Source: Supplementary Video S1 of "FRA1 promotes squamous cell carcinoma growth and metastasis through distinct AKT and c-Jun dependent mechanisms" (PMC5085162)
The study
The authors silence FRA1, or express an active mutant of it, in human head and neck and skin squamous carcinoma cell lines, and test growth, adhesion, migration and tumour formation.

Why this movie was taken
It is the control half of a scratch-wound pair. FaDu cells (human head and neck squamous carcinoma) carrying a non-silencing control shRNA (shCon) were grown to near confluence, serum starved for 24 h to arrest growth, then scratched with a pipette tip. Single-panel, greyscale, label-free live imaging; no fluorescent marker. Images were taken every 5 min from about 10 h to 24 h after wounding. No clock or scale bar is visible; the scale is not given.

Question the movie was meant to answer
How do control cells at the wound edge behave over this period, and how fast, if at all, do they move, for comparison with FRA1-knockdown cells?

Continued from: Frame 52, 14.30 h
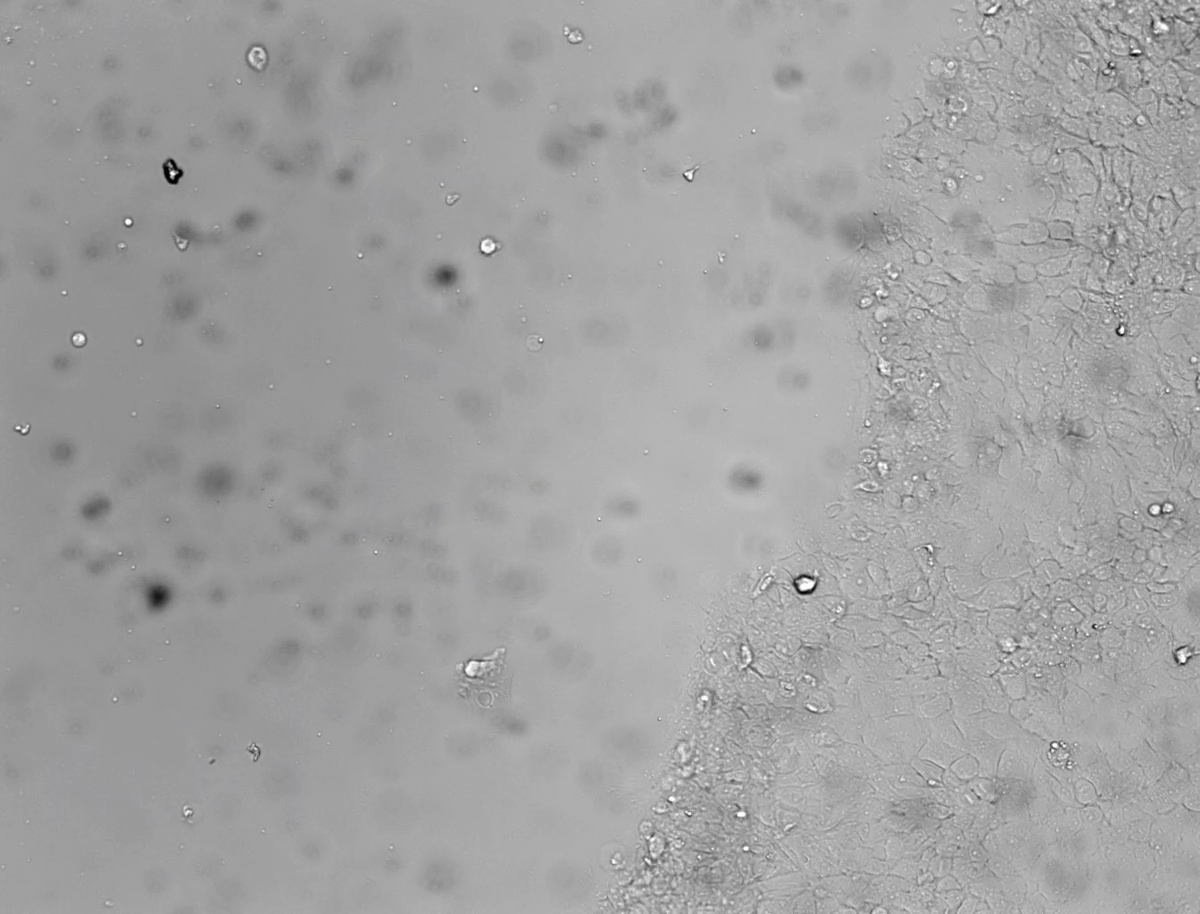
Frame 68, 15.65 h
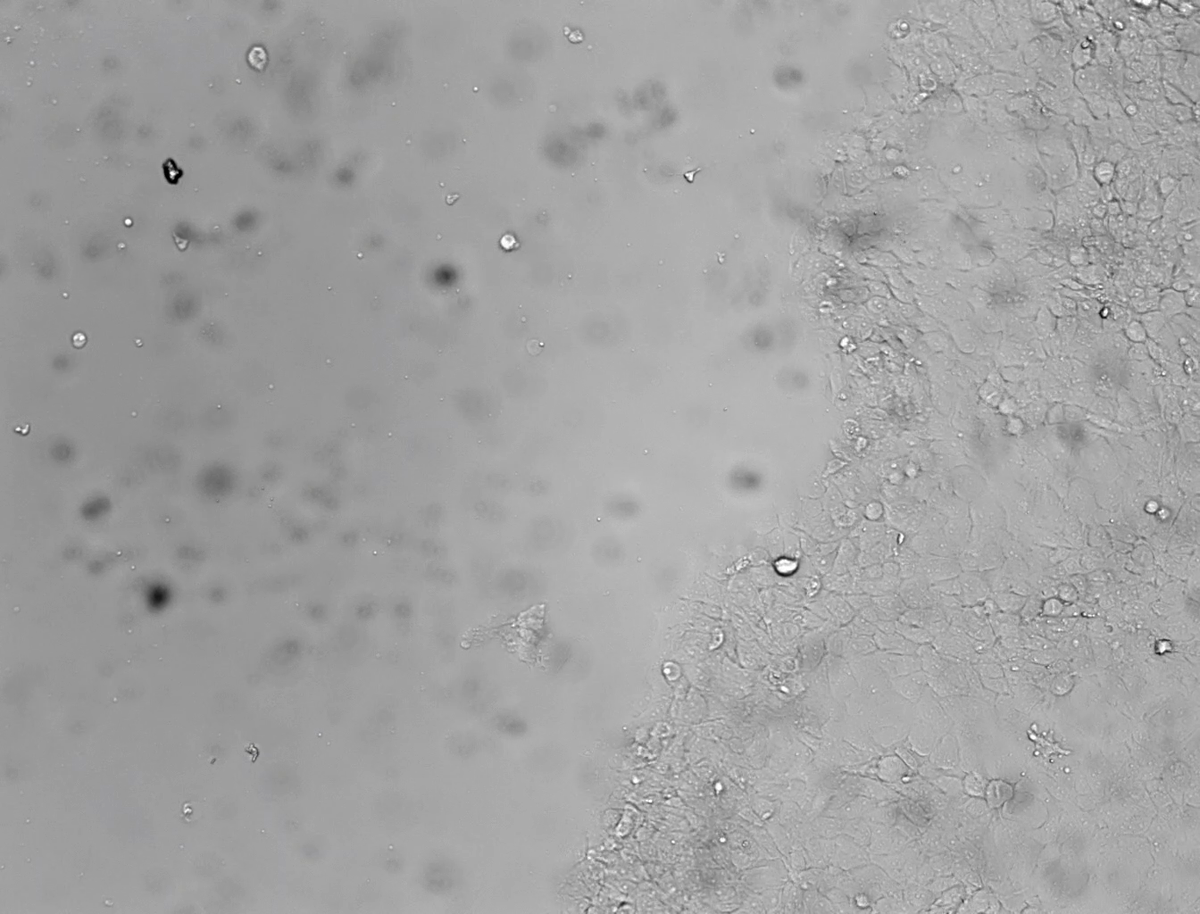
The FaDu sheet is still migrating as a joined layer, while more of its interior cells pass through mitosis. The upper margin gains one to two cell widths, more than the middle and lower margins, and the deep doublet barely moves.

A few rows behind the middle margin, a cell rounds up by 14.55 h, held by retraction fibres that probably anchor it to the dish. It stays round until 15.23 h, then is replaced by adjoining rounded bodies by 15.40 h, a sequence that suits mitotic rounding and cytokinesis. A second cell nearer the margin becomes a pair at almost the same time. Other cells deeper in the sheet round up too, one showing a line across its middle that is probably a metaphase plate. Starvation arrest was therefore incomplete or wearing off.

The blistered cell breaks into scattered fragments by 14.55 h, as expected of a cell that died during mitosis.

The isolated wound cell reverses after about 14.55 h, crawling toward the sheet and trailing a thin tail that ends at a small bead left behind. It has probably repolarised, so its earlier retreat was not lasting directionality; attraction to the sheet is unproven.

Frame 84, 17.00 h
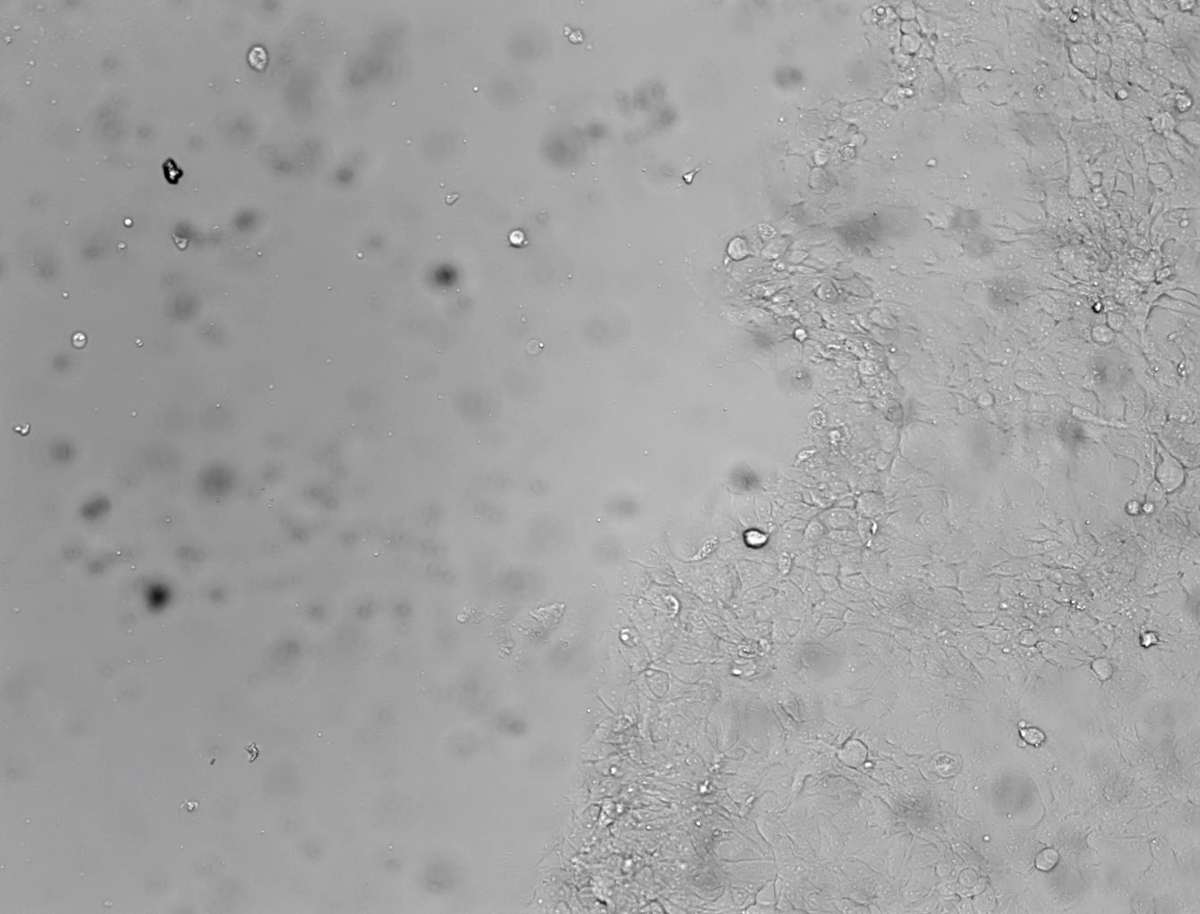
The FaDu sheet is advancing less evenly, and movement now reaches farther back. Its upper margin gains roughly two cell widths and pushes out a broad, multicellular lobe, leaving a shallow bay below it. This is the nearest approach yet to a leader finger, though cells within it stay joined and no single leader is clear. The deep doublet, almost still before, now shifts about half as far as the refractile marginal cell, probably because junctional tension recruits rows farther back. The cell at the lobe's tip rounds up by 17.00 h, either entering mitosis or losing adhesion.

Behind the middle margin, a cell stays round from 15.90 to 16.07 h, is replaced by two adjoining bodies at 16.24 h, then flattens into the sheet, which suits division and re-spreading. Deeper, the fragments of the cell that died draw together into one smooth oval body by 16.58 h, with beads still at its end, so the remains are probably contracting or being engulfed by a neighbour.

The isolated wound cell stops crawling and flattens thinly by about 16.3 h, probably as its adhesions spread.

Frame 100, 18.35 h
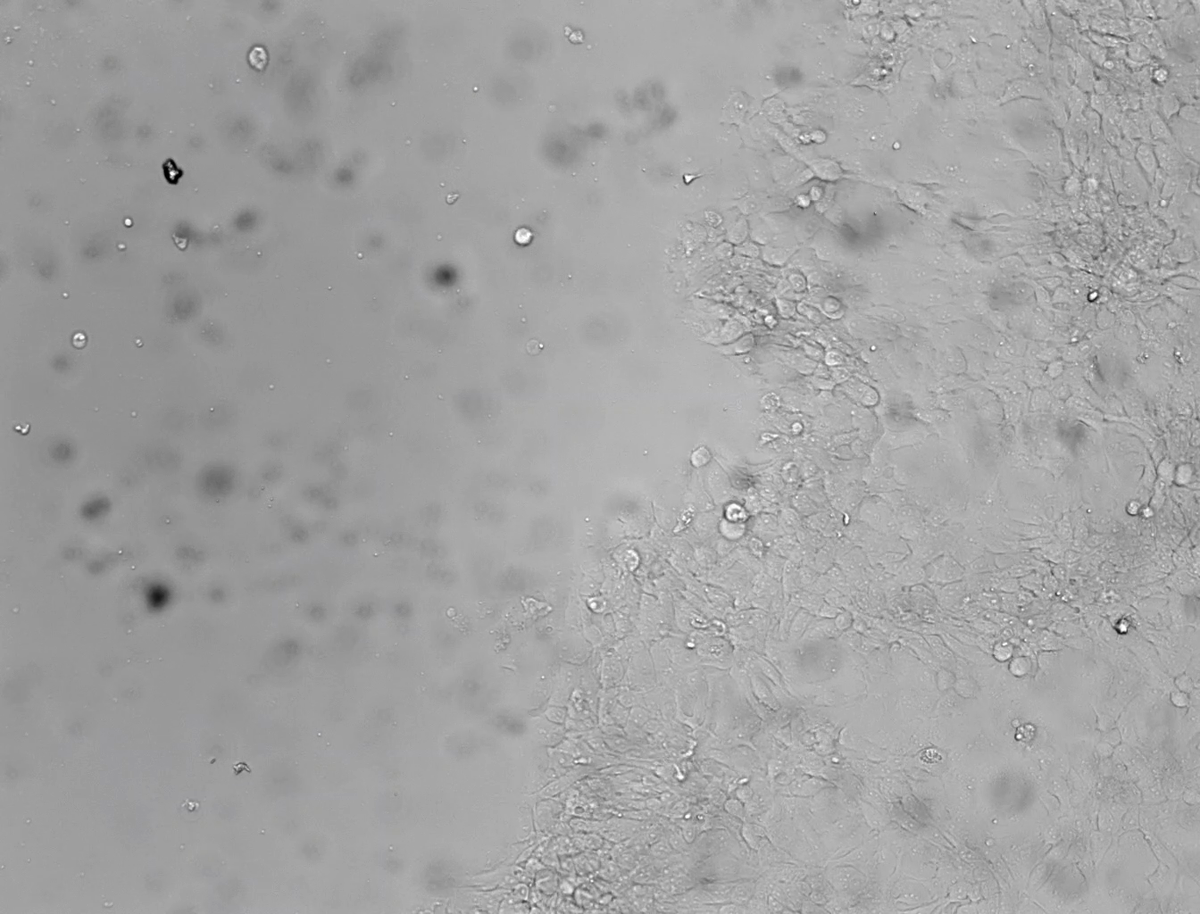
The sheet migrates faster than in the first hours while cells divide at its very front. The round cell at the lobe's tip is joined by a second rounding neighbour by about 17.2 h; both show lines across them that are probably chromosome plates. The tip cell splits into two at 17.51 to 17.67 h and the neighbour at about 17.8 h, and the daughters flatten into the lobe by about 18.2 h. The tip rounding was therefore mitosis, and the lobe still gains roughly two cell widths. The lower margin advances as far, the bay persists, and the deep doublet hardly moves.

Behind the lower margin, a cell rounds by 17.67 h, becomes a pair by 17.93 h, then separates and fades as its daughters re-spread. A further cell inside the lobe is a pair by 18.35 h.

The refractile marginal cell becomes lobed by 17.42 h, then a granular body beside a smooth one: blebbing death, division or a rounded neighbour are all possible. Deeper, the smooth oval remains of the dead cell turn beaded again at about 17.9 h, and a nearby granular oval cell is sharply blistered by 17.67 h and probably dying. The isolated wound cell stays flat, barely moving as the sheet approaches.

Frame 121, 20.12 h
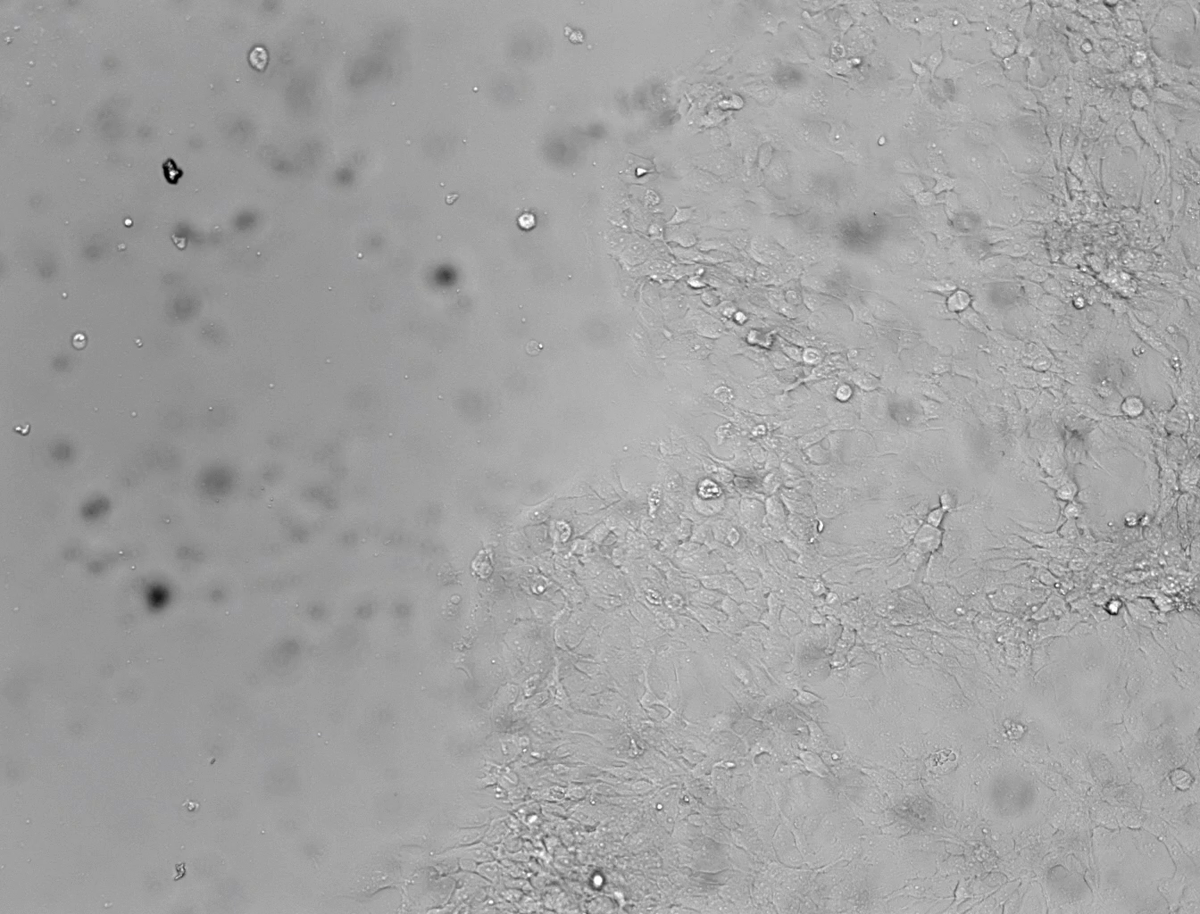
The sheet now moves forward on two fronts, and its crowded edge flattens as it goes. The upper lobe gains two to three cell widths, and its clump of rounded cells thins into a flat layer with a line of refractile bodies behind it. Below the bay, the margin pushes out a second broad lobe by about the same distance, fringed by thin lamellae, so Rac-driven spreading probably adds to migration. Around 19 h the lamellae reach the isolated wound cell, which thickens into a granular body, leaves fragments behind and then shifts forward at the lobe's tip, either crawling or carried. The bay's apex advances less, and the deep doublet barely moves.

Behind the front, a cell rounds up on radiating retraction fibres, shows a chromosome plate by 19.45 h, splits it at about 19.95 h and is two bodies by 20.12 h. A narrow strand nearby ends in another round cell, which also divides by 19.95 h. A round cell at the bay's edge elongates by 18.60 h, becomes two small bodies by 18.94 h, then flattens, probably dividing as well. The granular refractile body stays beside its smooth partner throughout, making recent division less likely than a dying cell beside a rounded neighbour.

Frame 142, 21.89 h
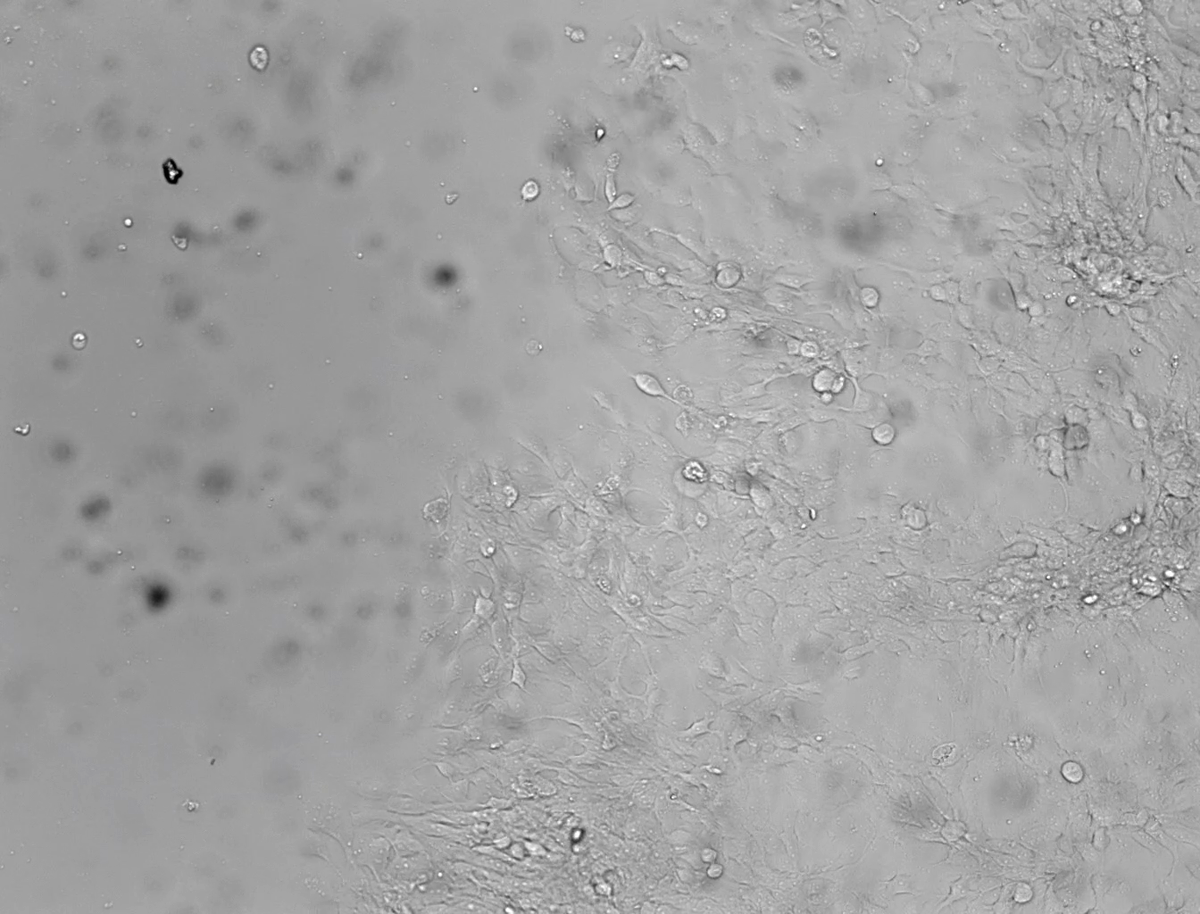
The sheet keeps advancing, but its edge is loosening from a compact layer into elongated cells that still mostly touch. The upper lobe gains about two cell widths and the lower lobe slightly less. The crowded cells along the upper lobe's bay side stretch into strands lying along the edge. By 21.64 h a spindle-shaped cell and thin processes point into the bay, narrowing it. The cells have probably polarised and remodelled their junctions under traction; this alone does not show an epithelial-mesenchymal transition.

Near the lower lobe's tip, a cell is round at 20.46-20.71 h, becomes two smaller bodies by 20.96 h, then flattens by 21.64 h, so division probably continues at the front. A large rounded cell beside the bay, present from about 21.30 h, has not resolved.

Deep in the sheet, one thick band draws into a tighter knot with cells radiating from it, for which actomyosin contraction is likely. The column of rounded cells nearby collapses into a clump by 20.80 h, and by 21.55 h a round cell within it shows a line like a metaphase plate, so mitotic rounding contributes there. The granular body and its smooth partner persist, shifting only slightly.

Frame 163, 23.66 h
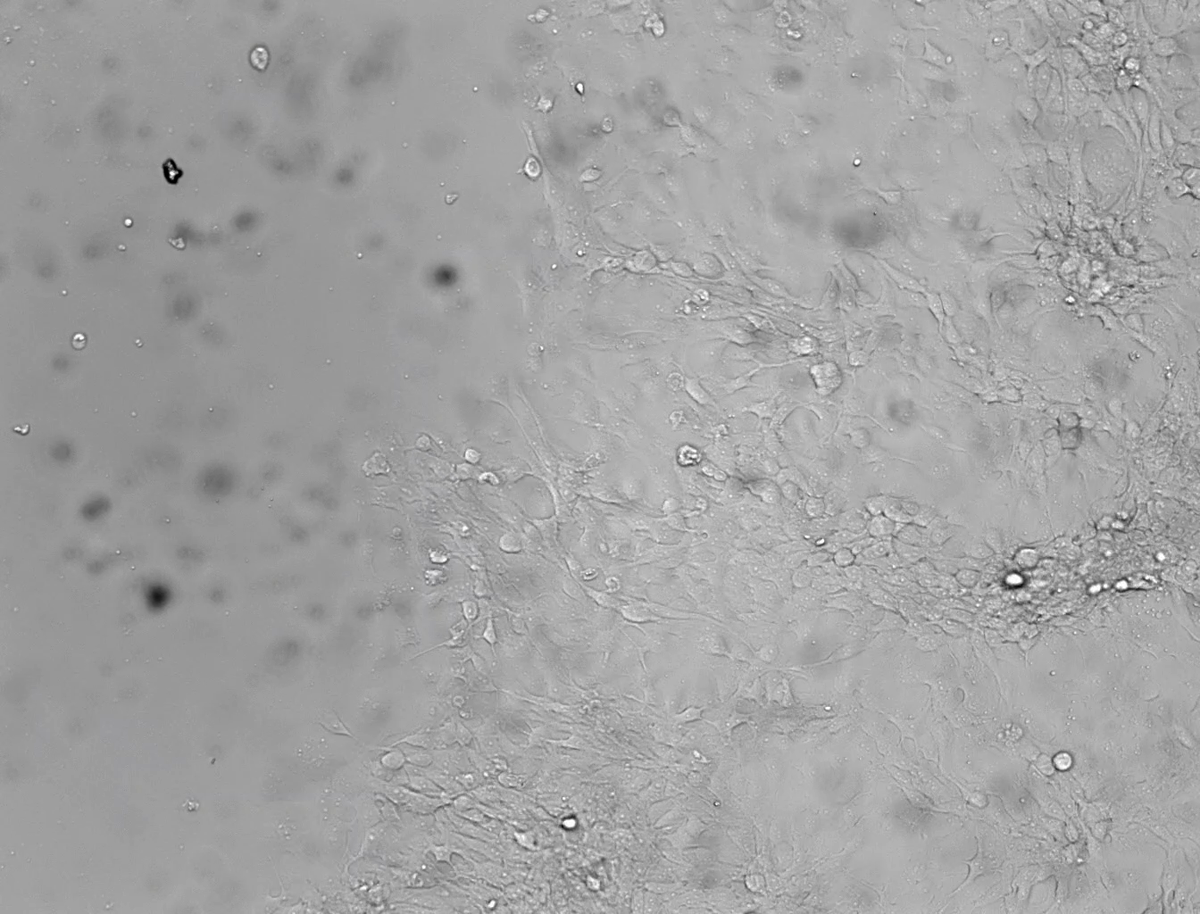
The FaDu sheet's advance is now evening out its front. The lower lobe gains roughly two cell widths and the upper lobe about half that, while cells fill the bay and largely close it. Near its former apex, the spindle-shaped cell rounds by 22.14 h and is replaced by two small bodies by 22.48 h, probably a division. A small round cell just ahead of the upper lobe briefly draws out a short process at about 22.4-22.8 h. A long marginal cell reaches it by about 23.3 h, but it stays rounded, so contact with it adds little to the gain.

Division continues farther back: two round cells each become a pair by 22.14 h, then flatten into the sheet. The large cell beside the bay stays round until 22.90 h, breaks into about four bright, similar lobes at 23.07 h and ends as one clump. Either a multipolar division whose daughters failed to separate or blebbing death would fit.

The thick deep band lengthens toward the wound as rounded cells build up along it, so rear cells are probably being drawn forward or crowded. The sheet was still moving near 24 h.

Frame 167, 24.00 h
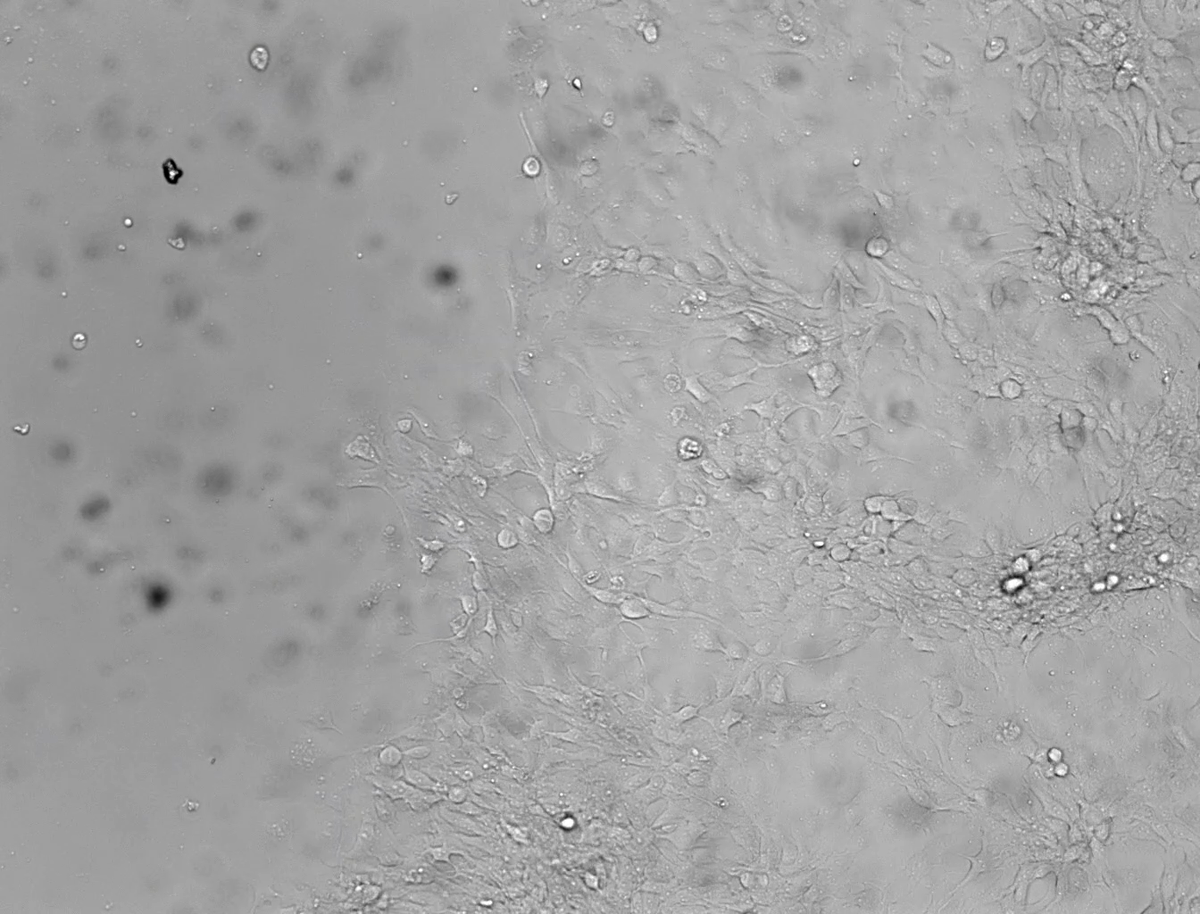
The FaDu sheet reaches 24 h still migrating, with division continuing inside it and the wound still open. The lower lobe gains roughly half a cell width in 20 minutes, and the granular body at its tip, once the isolated wound cell, shifts forward with it. A thin process extends ahead of the lobe by 23.75 h and persists, probably an actin-based protrusion probing for new adhesions. Behind it, two bright bodies dim as they probably flatten into the layer.

Where strands meet behind this lobe, a cell swells from a narrow shape into a triangle by 23.75 h and a sphere by 23.92 h. It stays attached to its strand, so mitotic rounding is likely; a faint line across it could be a metaphase plate. Deep in the sheet, a long-round cell elongates at 23.75-23.83 h and is two equal bodies by 23.92 h, a timing that fits cytokinesis.

The clump beside the former bay neither splits nor re-spreads, which fits death or a division whose daughters failed to separate.

